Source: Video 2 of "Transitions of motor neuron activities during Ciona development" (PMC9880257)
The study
The authors image calcium in one pair of motor neurons, MN2L (left) and MN2R (right), in the motor ganglion of the ascidian Ciona robusta (Ciona intestinalis type A), from tailbud embryo to tail absorption. They ask how activity in this pair develops and how it relates to tail movement.

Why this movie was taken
To follow both neurons and their axons together in a living embryo. The embryo was electroporated with pSP-CiVAChT:GCaMP6s, a calcium sensor (green, brighter when calcium rises), and fixed on a glass-based dish by its dorsal side so that both neurons can be seen. Confocal laser-scanning microscopy, 488 nm excitation, at 20°C; green is overlaid on a grey image of the embryo. Single panel. The motor ganglion lies at the trunk-tail junction. The frames do not label left and right. Scale bar 50 µm. A clock is printed at top left, from 0 ms to 19 min 43 s in the last frame; whether it runs without restarting is not stated.

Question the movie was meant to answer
How do the axons and calcium signals of the two MN2 neurons behave over time, and how do the two sides compare?

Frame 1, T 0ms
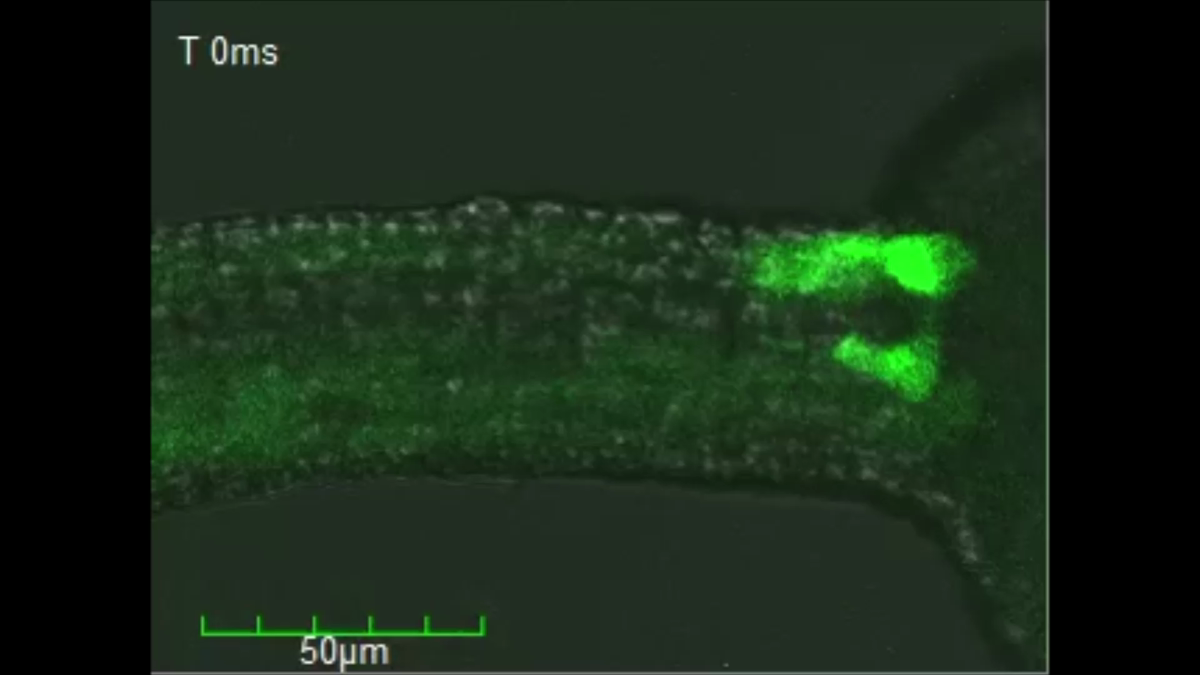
The system is the simplest part of a chordate swimming circuit: one pair of cholinergic motor neurons, MN2L and MN2R, on either side of the midline in the motor ganglion at the trunk-tail junction. From other work, Ciona motor neurons send axons toward the tail and release acetylcholine onto the muscle bands on their own side. VAChT loads acetylcholine into vesicles, so its promoter places GCaMP6s in cholinergic cells. Calcium rises when a neuron depolarizes and opens calcium channels. Earlier Ciona studies found that such neurons become rhythmically active before mature swimming, so the movie can test whether the two sides fire together and whether their axons extend in parallel.

At this moment both neurons have switched on the reporter and are already polarized toward the tail, with cell bodies roughly 20 µm apart. One has a very bright cell body and a broad tailward extension, the labelled whole spanning about 40 µm; its partner is dimmer and spans about 20 µm. The extensions are probably young axons, though neighbouring labelled cells could contribute to the broader one. The brightness difference does not yet mean unequal activity, because electroporation often gives uneven plasmid doses. The faint signal along the tail is probably autofluorescence or weak muscle expression.

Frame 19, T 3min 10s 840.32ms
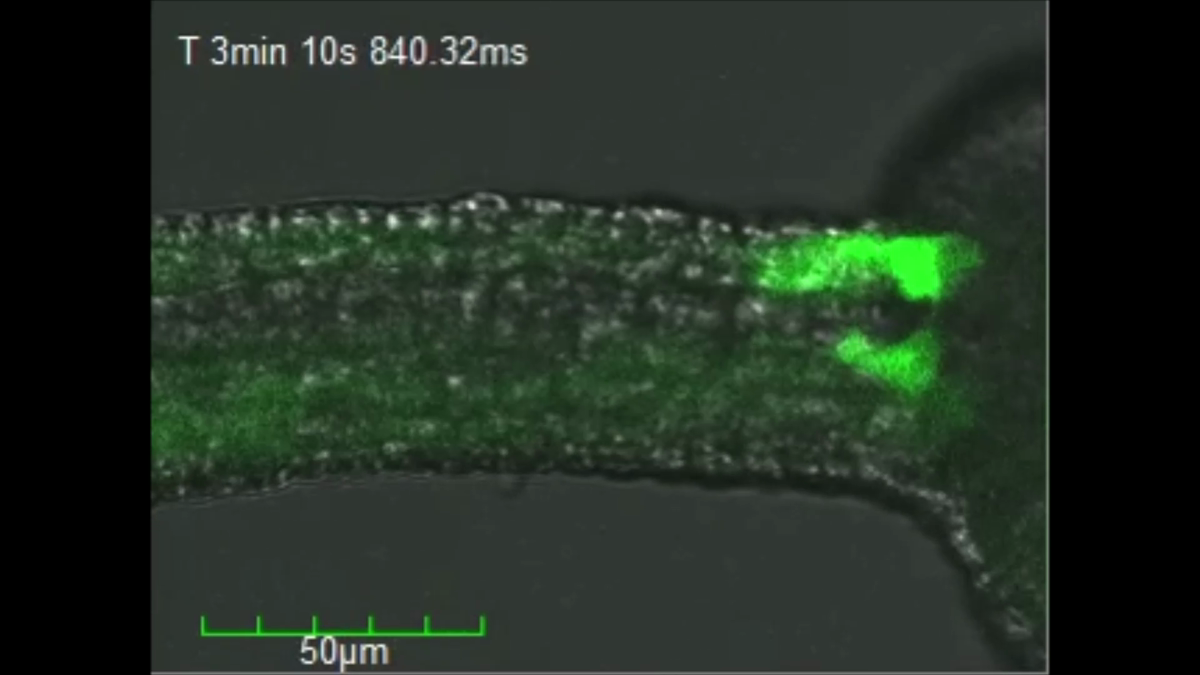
The motor pair is mostly quiet, but the brighter side already shows one small, brief calcium rise. About 1 min 25 s in, its broad tailward part brightens by roughly a fifth and falls most of the way back within 21 s, while its partner and the tail haze do not change. This is probably a weak spontaneous depolarization that let in little calcium. More slowly, the saturated part near the trunk broadens toward the midline; rising resting calcium, a small focus change or a change in cell shape could each do this, and saturation hides further rises there. The partner's slight dimming means little, because the opening frame is brighter everywhere. Earlier Ciona work described spontaneous transients in these neurons before swimming, and briefer ones may have fallen between frames.

Neither extension has advanced measurably. Growing axons typically cover tens of micrometres per hour, so only one or two micrometres would be expected in three minutes, and the lack of visible growth does not mean that they have stalled. The tail does not bend.

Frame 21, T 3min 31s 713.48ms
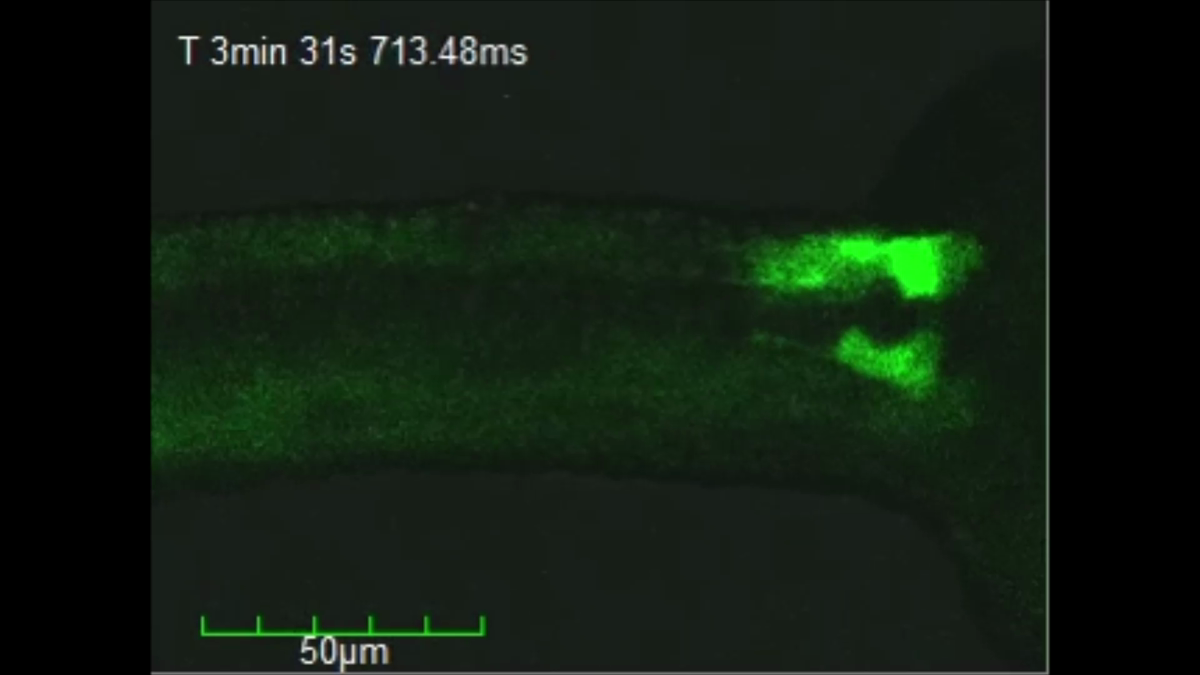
The dimmer motor neuron already has a slender axon running toward the tail. A faint, thin process leaves the tailward tip of its cell body and can be followed for about 15 µm, close to the midline. It was probably there before: growing 15 µm in 21 s would be far faster than a growth cone advances, and the grey embryo image has faded, so weak fluorescence no longer competes with it. A small focus shift could also have helped. This revises the earlier notes, which took the thick extensions for young axons; they are more likely cell body, axon base or neighbouring labelled cells.

On the brighter side, one or two very faint strands continue tailward beyond the broad labelled region, possibly the matching axon, but too weak to compare lengths.

Neither cell body shows a clear GCaMP6s transient and the tail stays still, so the pair still appears quiet at the sampled moments.

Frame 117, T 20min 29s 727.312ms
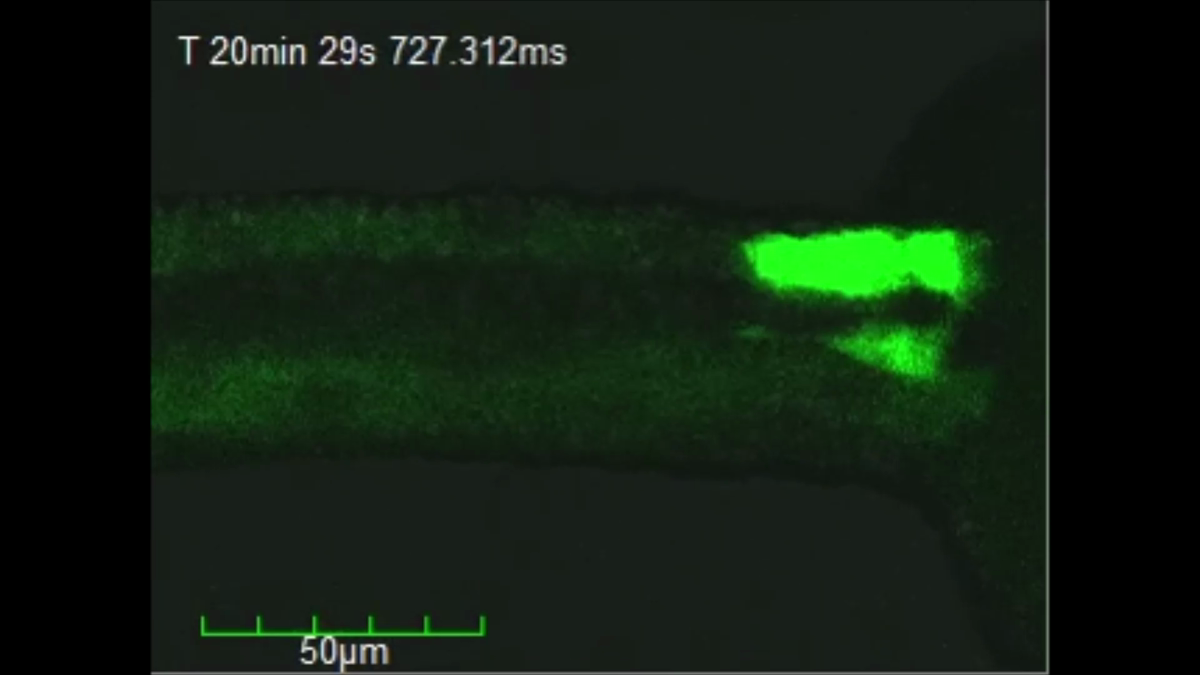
Both sides of the motor ganglion have been firing separate calcium transients for several minutes, and the present flare is the strongest so far. The tailward part of the brighter side rises modestly at about 5 min 39 s, 7 min 25 s and 8 min 29 s. The dimmer neuron then flares alone at 10 min 14 s, 14 min 28 s and, more weakly, 16 min 15 s, each time with its thin axon and distal swelling and each time gone within 21 s. The brighter side answers with saturating flares at 18 min 22 s and now, when its partner stays at baseline. The cells probably depolarize spontaneously and let calcium in through voltage-gated channels. The tail does not bend, so the events are either subthreshold for the muscle or not yet coupled to it.

At 10 min 14 s a fine process also lights up on the trunkward side of the dimmer neuron, so cell body, axon and this process probably belong to one cell.

The present flare fills a sharply bounded block about 25 µm long, with a notch separating it from the always-saturated part nearer the trunk. This suggests two adjacent cells; the tailward one may be the MN2.

More slowly, the dimmer neuron tapers into a wedge pointing tailward. The swelling along its axon, perhaps a growth cone, shows little net advance.

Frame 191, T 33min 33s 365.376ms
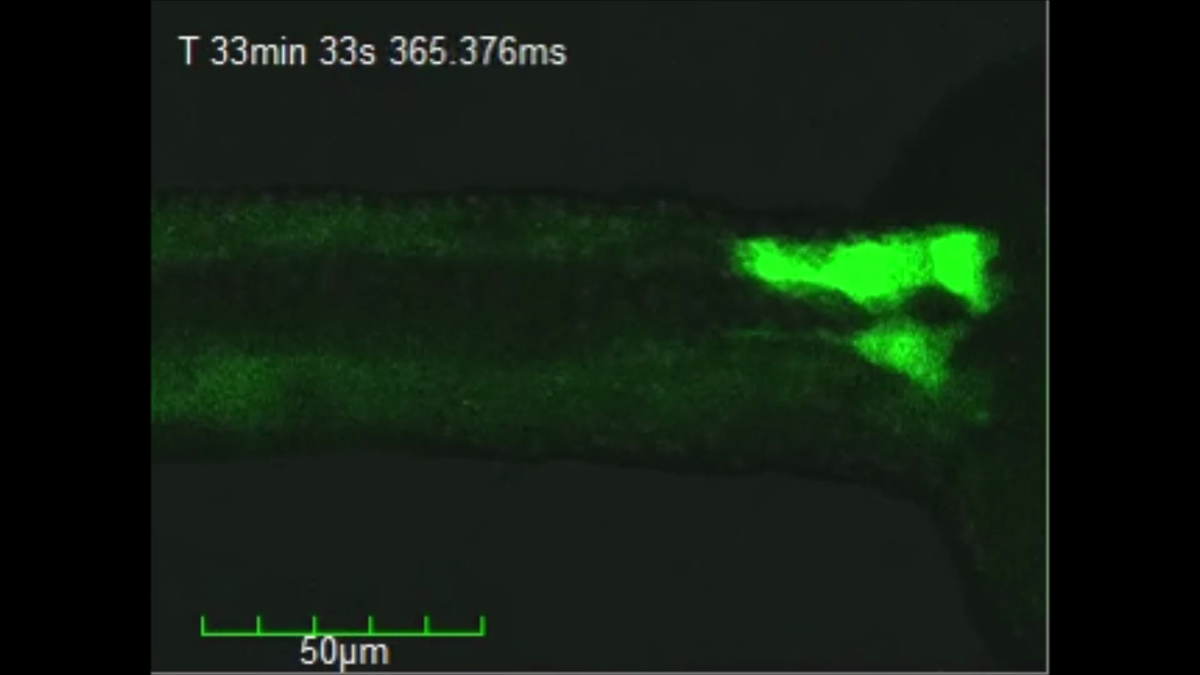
Both sides of the motor ganglion keep firing every few minutes, mostly one at a time. After the 20 min 29 s flare the tailward cell on the brighter side is partly recovered 21 s later and near baseline after 42 s, just as its partner rises slightly. The partner flares strongly at 22 min 37 s, including its thin axon and distal swelling, and is back within 21 s. The tailward cell then brightens modestly at 24 min 1 s and 24 min 44 s and more clearly at 27 min 12 s, when it takes about 40 s or more to fade. It rises again at 31 min 48 s, the partner rises weakly at 32 min 52 s, and the tailward cell now flares alone. Each neuron probably depolarizes spontaneously on its own slow timing. Runs of several flares on one side argue against strict alternation, though weak mutual inhibition is not excluded. The tail stays still.

The shared flare of cell body, axon and swelling supports their being one neuron. Its axon now runs about 20 µm, partly because the cell body has rounded up toward the trunk, with only a few micrometres of possible tip advance. The tailward cell opposite has narrowed at its tail end, perhaps forming its own axon base.

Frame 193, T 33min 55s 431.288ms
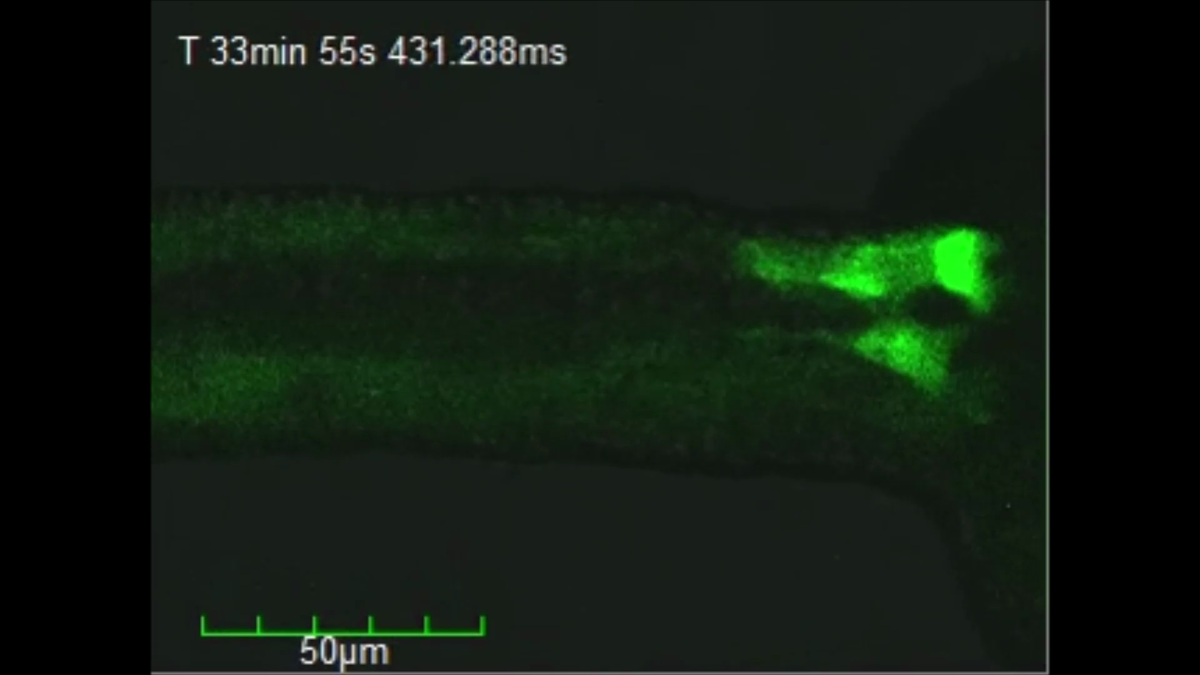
The active tailward cell has come down from its flare, clearing its calcium within 22 s, somewhat faster than after its 20 min 29 s flare. This fits a transient in which the membrane repolarizes, calcium channels close, and pumps and exchangers remove calcium; GCaMP6s itself takes seconds to dim. The signal falls along the whole 30-35 µm flaring stretch, including its narrow tailward end, so that stretch behaves as one neuron or as closely coupled neighbours. The trunkward cell stays saturated behind a sharp border, which supports its being separate but hides any activity of its own.

With saturation gone, a brighter wedge about 10 µm long remains on the midline-facing side, tapering tailward much like the opposite neuron. It could be a separate MN2 cell body overlapping dimmer labelled cells, or a region where calcium or sensor remains higher.

The partner and its thin axon show no matching flare, and the tail does not bend. Neither side shows measurable axon growth.

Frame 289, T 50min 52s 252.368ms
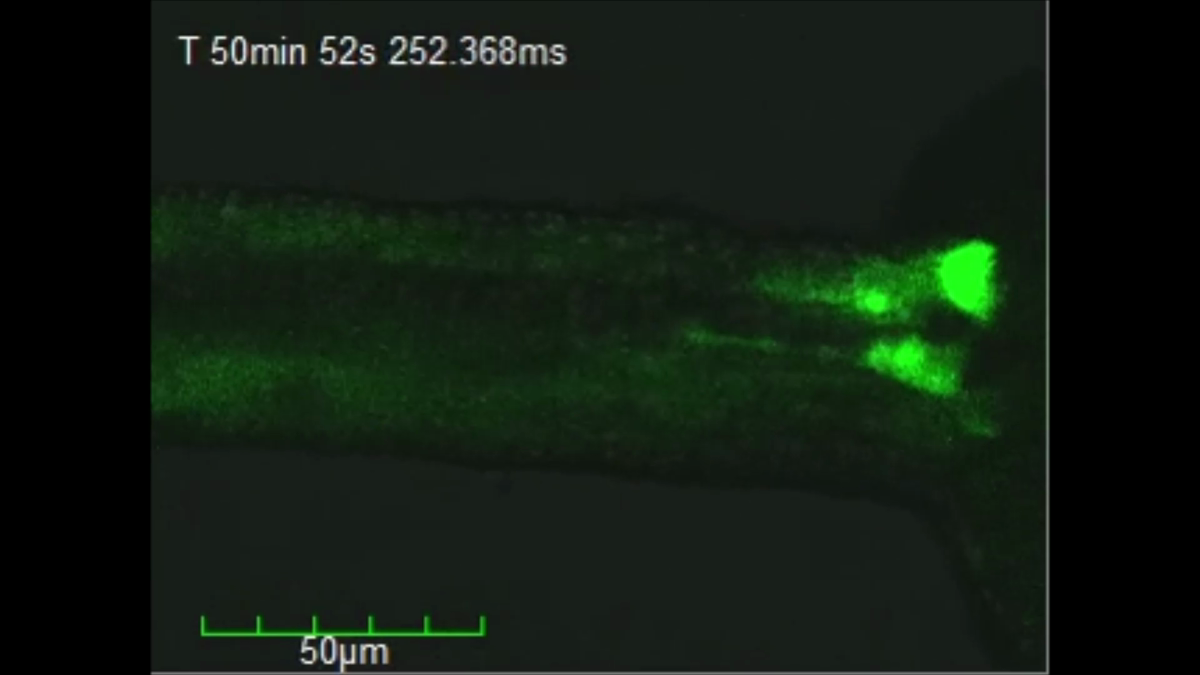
The dimmer motor neuron extends its axon along the tail while both sides go on firing. The tip advances about 10 µm in 17 min, near 35 µm per hour, a plausible growth-cone speed, while the cell body shifts a few micrometres trunkward, so the axon lengthens from about 20 to 32 µm. Most of the advance falls in the first half. The distal stretch stays brighter than the thin shaft, probably because a growth cone and thicker young axon hold more sensor.

This neuron flares at 34 min 16 s, 39 min 13 s, 42 min 45 s and 46 min 38 s, each time out to the growing tip and each time for less than about 40 s. The tailward cell opposite flares at 35 min 42 s and again at 42 min 45 s, staying raised for another 20-40 s. That second flare overlaps its partner's, the first clear joint event; chance, coupling or a shared input could explain it. The flank of the tail opposite the dimmer neuron shifts by 0.2-0.3 µm at 34 and 39 min, too little to call a twitch.

Between flares the brighter side's stretch dims and narrows, and its midline-facing wedge shrinks to a bright spot about 5 µm across, through falling resting calcium, cell shape or focus. No equally clear axon appears there, so outgrowth looks unequal, though depth may hide it.

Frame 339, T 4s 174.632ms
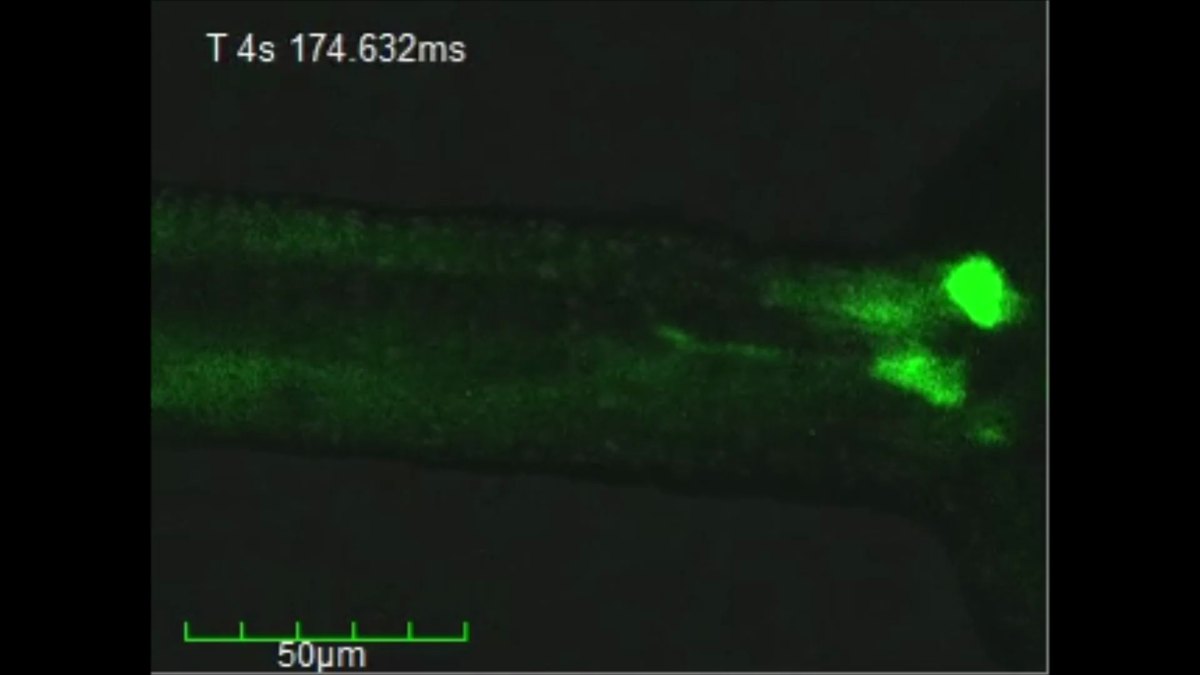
The dimmer motor neuron keeps extending its axon, now to about 38 µm from about 31, and keeps firing. It flares clearly at 54 min 3 s and more weakly at 51 min 35 s and 57 min 15 s, each time with its axon out to the bright end and each time back near baseline within about 20 s. No matching flare appears opposite. The tip advances only 1-2 µm in the first 7 min, slower than the earlier 35 µm per hour; most of the rest appears across a clock restart. That gap has unknown length and the field has shifted, so the later rate cannot be calculated. The flares therefore do not go with faster growth here. The brighter distal end now angles slightly toward the midline, perhaps a growth cone steering, though a change of focal plane could contribute.

On the brighter side, the tailward stretch dims gradually, and its compact spot spreads and fades over several minutes before the restart. That is much slower than the earlier 22 s decay, so changing cell shape, focus or resting calcium fits better than a transient. The trunkward cell rounds up but stays saturated, hiding its activity. No clear matching axon appears here. The tail stays straight.

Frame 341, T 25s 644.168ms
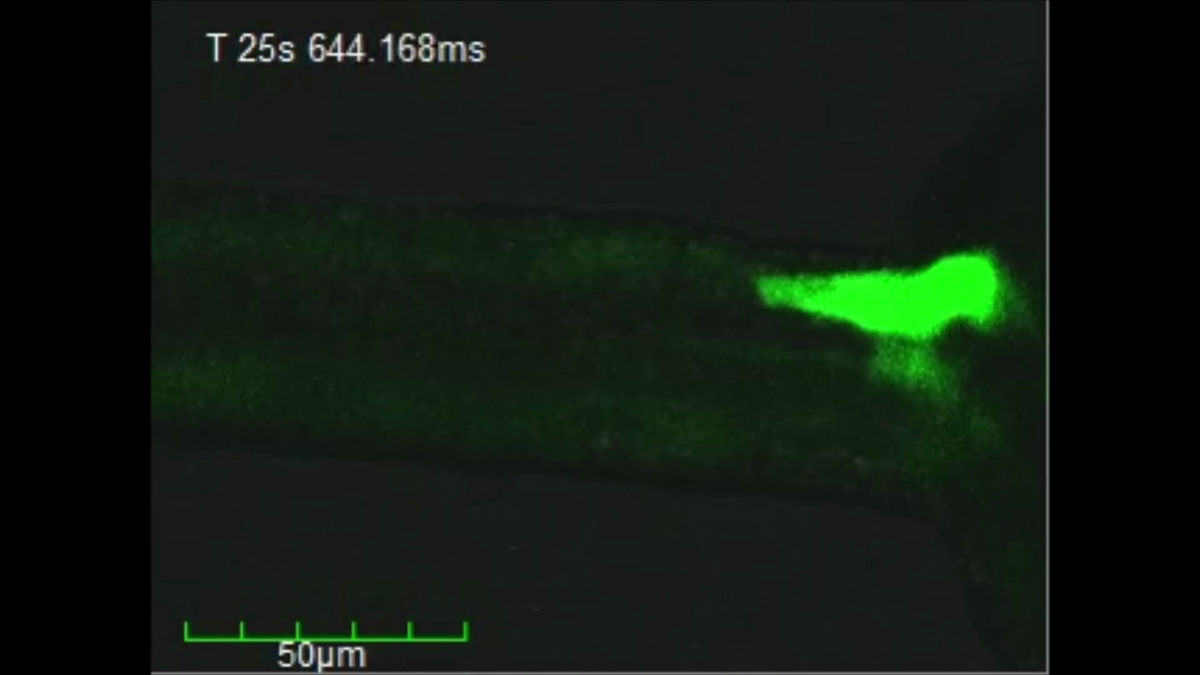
The tailward cell on the brighter side appears to flare again, while its partner across the midline does not. If the clock has not restarted again, this stretch goes from dim to saturated within 21 s, probably because spontaneous depolarization let calcium in. The signal fills about 32 µm, down to a narrow tailward end, much as in the earlier flares, which again suggests one neuron or closely coupled neighbours. The border with the trunkward cell has vanished, but saturation could merge two separate cells, so this does not show that calcium passed between them.

The partner's cell body dims and blurs, and its axon fades to a faint trace without its bright distal end. A focal shift toward the brighter side probably explains much of this, since an axon would hardly retract so quickly and leave a trace. The same shift may exaggerate the flare and weakens the side-to-side comparison. The tail stays straight, so there is still no visible muscle response.

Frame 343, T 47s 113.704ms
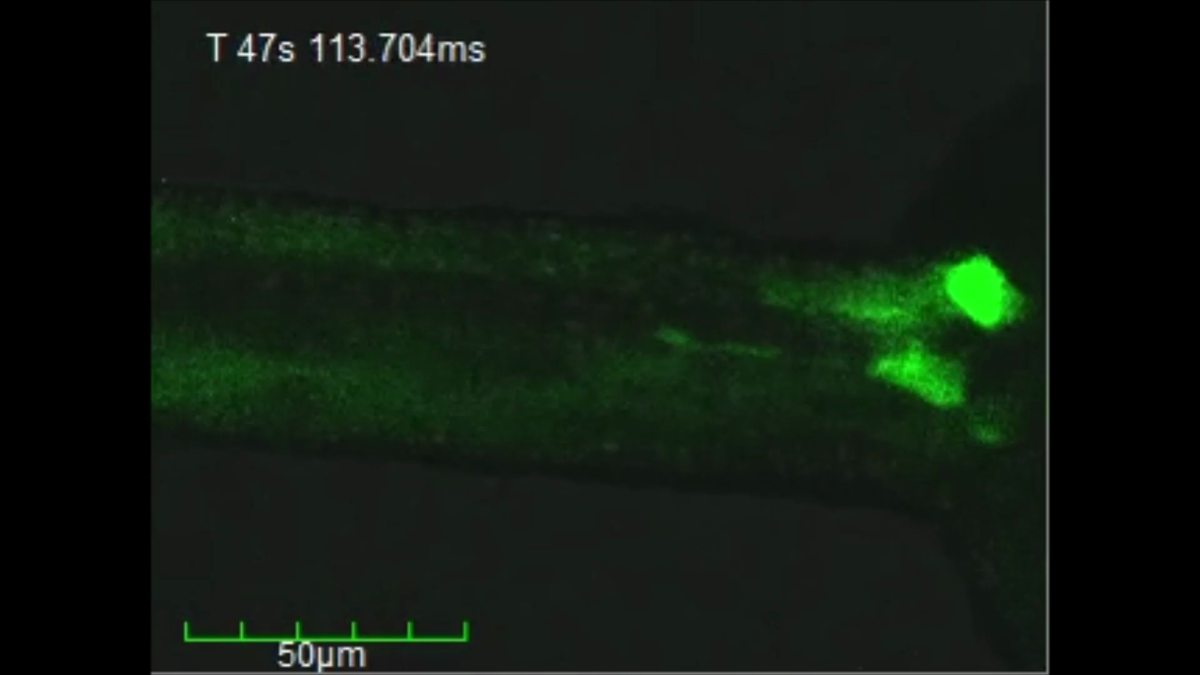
The tailward cell on the brighter side has come down from its flare within about 21 s, much like its earlier 22 s recovery, probably as calcium channels closed and pumps cleared the calcium. Its roughly 30 µm stretch falls from saturation to a faint haze, with a slightly brighter midline-facing patch where its compact spot used to be. The trunkward cell stays saturated and is again clearly demarcated, so the apparent merging during the flare probably came from saturation, not from the two cells becoming one.

The opposite neuron's cell body and bright axon end sharpen again, and the tip is still about 38 µm from the cell body. Its fading was therefore not retraction. Return to focus explains its recovery better than a calcium rise, although a small rise cannot be excluded. The brief defocus coincided with the flare, so a slight muscle twitch is possible, but no tail bend is seen and drift would do the same.

